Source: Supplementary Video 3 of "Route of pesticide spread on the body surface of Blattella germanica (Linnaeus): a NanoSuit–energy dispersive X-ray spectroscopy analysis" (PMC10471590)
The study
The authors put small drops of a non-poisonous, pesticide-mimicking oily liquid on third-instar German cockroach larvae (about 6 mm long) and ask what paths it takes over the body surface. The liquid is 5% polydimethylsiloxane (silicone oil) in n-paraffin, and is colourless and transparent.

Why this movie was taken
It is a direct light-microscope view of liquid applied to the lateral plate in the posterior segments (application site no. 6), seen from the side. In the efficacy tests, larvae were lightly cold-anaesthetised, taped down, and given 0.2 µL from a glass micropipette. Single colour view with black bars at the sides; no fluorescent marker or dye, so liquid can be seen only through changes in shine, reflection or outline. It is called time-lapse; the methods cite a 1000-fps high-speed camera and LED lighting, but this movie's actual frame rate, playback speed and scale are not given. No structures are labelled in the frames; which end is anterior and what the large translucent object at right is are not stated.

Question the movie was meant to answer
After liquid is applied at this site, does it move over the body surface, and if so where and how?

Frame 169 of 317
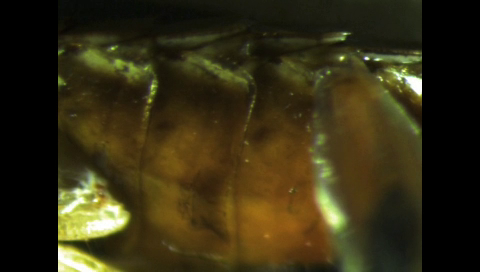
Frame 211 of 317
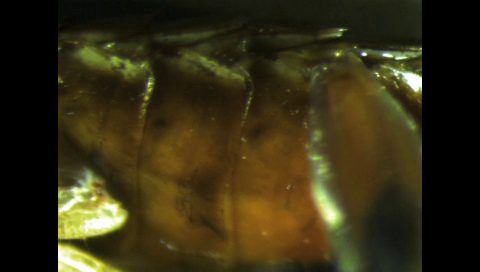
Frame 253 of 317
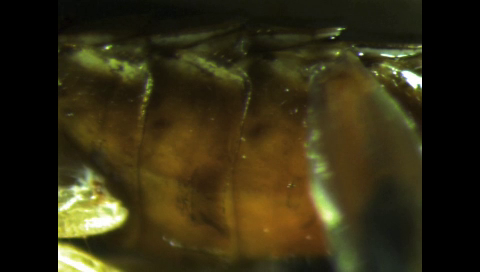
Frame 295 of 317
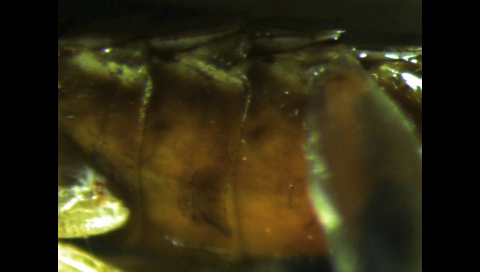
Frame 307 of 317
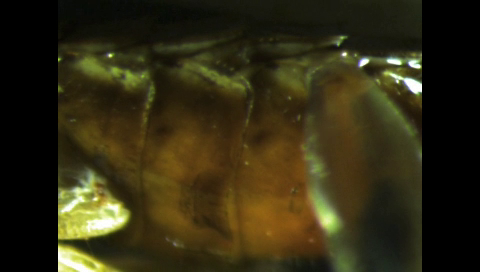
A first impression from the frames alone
Glints on an evenly pale ledge appear, fuse into a strip, then separate into three large reflections that outlast the posture change. Seen: the ledge is evenly pale at 145, small glints appear by 161-169, they elongate and nearly fuse at about 224-269, and they separate again by 278. They stay large and roughly evenly spaced at 305-314, when the abdomen is nearly back to its early depth. The fold beads largely return with posture and these do not. Inference: oil drawn along the plate edge could form a rivulet that then gathers into beads, which thin liquid threads are known to do. Tilted glossy cuticle remains a strong alternative.

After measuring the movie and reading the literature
Changing glints on a cockroach's back-plate edge
Bright spots appear and change along the edge of one young cockroach's back plate after its abdomen starts to move; they are probably shifting lamp reflections, and the movie does not show an oil thread breaking into beads, though it cannot rule out a thin oil film.

A cockroach's abdomen is roofed by overlapping plates whose edges overhang its softer side. Oil was applied to that side, and the first reader saw glints on a plate edge appear, fuse and part, perhaps as an oil thread gathering into beads.

The decisive control, a dry larva in the same poses, does not exist here. Everything below concerns one animal and one margin.

The glints are real. The ledge has none at 131-161; bright area reaches 77 px at 227-233 and 177 px at 311. About 53 distinct images underlie the 317 frames.

The bead story does not fit. The leftmost glint stays apart. Its two neighbours merge, part and merge again, and counts depend on threshold. The rightmost final reflection starts as a separate spot at 269. Gaps are 30 and 20 px, with the last glint near the picture edge.

Nor do the glints clearly outlast the posture change. At 311 about half the upward and 9-38% of the sideways shift had reversed. At equal height the glint area is 177 px on return and 0 earlier, but these are different poses, 5-6 px apart.

I favour changing lamp reflections, at about 65%. Glints come only after the abdomen moves. One of three slides 11.6 px while three nearby landmarks move at most 0.3 px; the other two keep their place. The pale band beneath survives, dimming about 10% and mostly recovering. Glints grow most as the body drops at the end. In Video 2 one fold highlight slides 25 px while the body edge moves 11.5 px, and it splits.

Several results count against this. Two of three glints do not slide. A liquid edge could slide as well, and Video 2 is also oil-treated. Area grew at 203-233 with height nearly constant, step size does not predict glint change, and the correlation with sideways shift is confounded with time. A thin oil film therefore keeps about 22%. Roll of the plate is inferred, not measured.

Merging and separating highlights on rotating glossy objects are known, as are highlights on glossy insect cuticle. The paper does not report these glints. It says liquid 'seemed to spread' with unclear detail, and its site 6 line scans follow the lateral plate. A dry larva moved through the same poses, or a silicon map of this margin, would settle the cause.

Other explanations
(a) An oil film or advancing liquid edge changes the gloss of the margin, with posture selecting what shines: about 22%. For: the second glint's run slows as a front might, slow growth at 203-233, hysteresis, about 10% dip in paleness. Against: paleness largely recovers at 311, and no film outline is seen apart from the glints.
(b) Oil rivulet breaking into beads: about 3%. Against: the first glint never joins the strip, the third arises separately, spacing is uneven, merging reverses, and the count depends on threshold.
(c) Native droplets (Fig. 7) or fixed bumps acting as small mirrors: about 8%. For: 2 of 3 glints keep their place. Against: the second slides and forms a strip.
(d) Pipette refraction or shadow as main cause: about 2%. Its edge ended about 9 px up and 11 px left, so it may affect the left end.

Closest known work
Nearest: PMC6187428 (opened, passages): rotating glossy objects of uneven curvature change the spacing and overlap of highlights, including merging. Same behaviour; differs in being rendered objects. All that is left as new is this instance on a cockroach plate margin, with its cause untested.
PMC5427979 (opened, passages): glossy convex beetle cuticle gives highlights set by lighting geometry; no motion series.
PMC10471590 (opened; source): same movie, lateral-plate spread, no margin glints.
PMC5576082 (opened, passages): water wets flat-bug cuticle as a spreading, darkening front; here the ledge dims about 10% and largely recovers.
PMC4490368 (opened, passages): liquid on a fibre breaks into droplets of uniform wavelength; here spacing is uneven and no film is seen.
PMC6534613, PMC6558302: search openings only, not opened.

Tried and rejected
Noise or repeated frames as cause: rejected, changes persist over tens of distinct images. Wetting darkening: only about a 10% dip, largely recovered, so neither clear support nor exclusion. Same-pose comparison: undecided. Step-by-step coupling of movement and area: none (rho about -0.1), which counts against a simple tilt account. Sliding as proof of reflection: only 1 of 3 glints slides, and a liquid edge could slide too. Ledge tilt from the brightest row failed because glints capture it. Pipette tracking is approximate (late match 0.87-0.92). Landmark tracks disagree after 203, so only 167-185 is used for sliding.

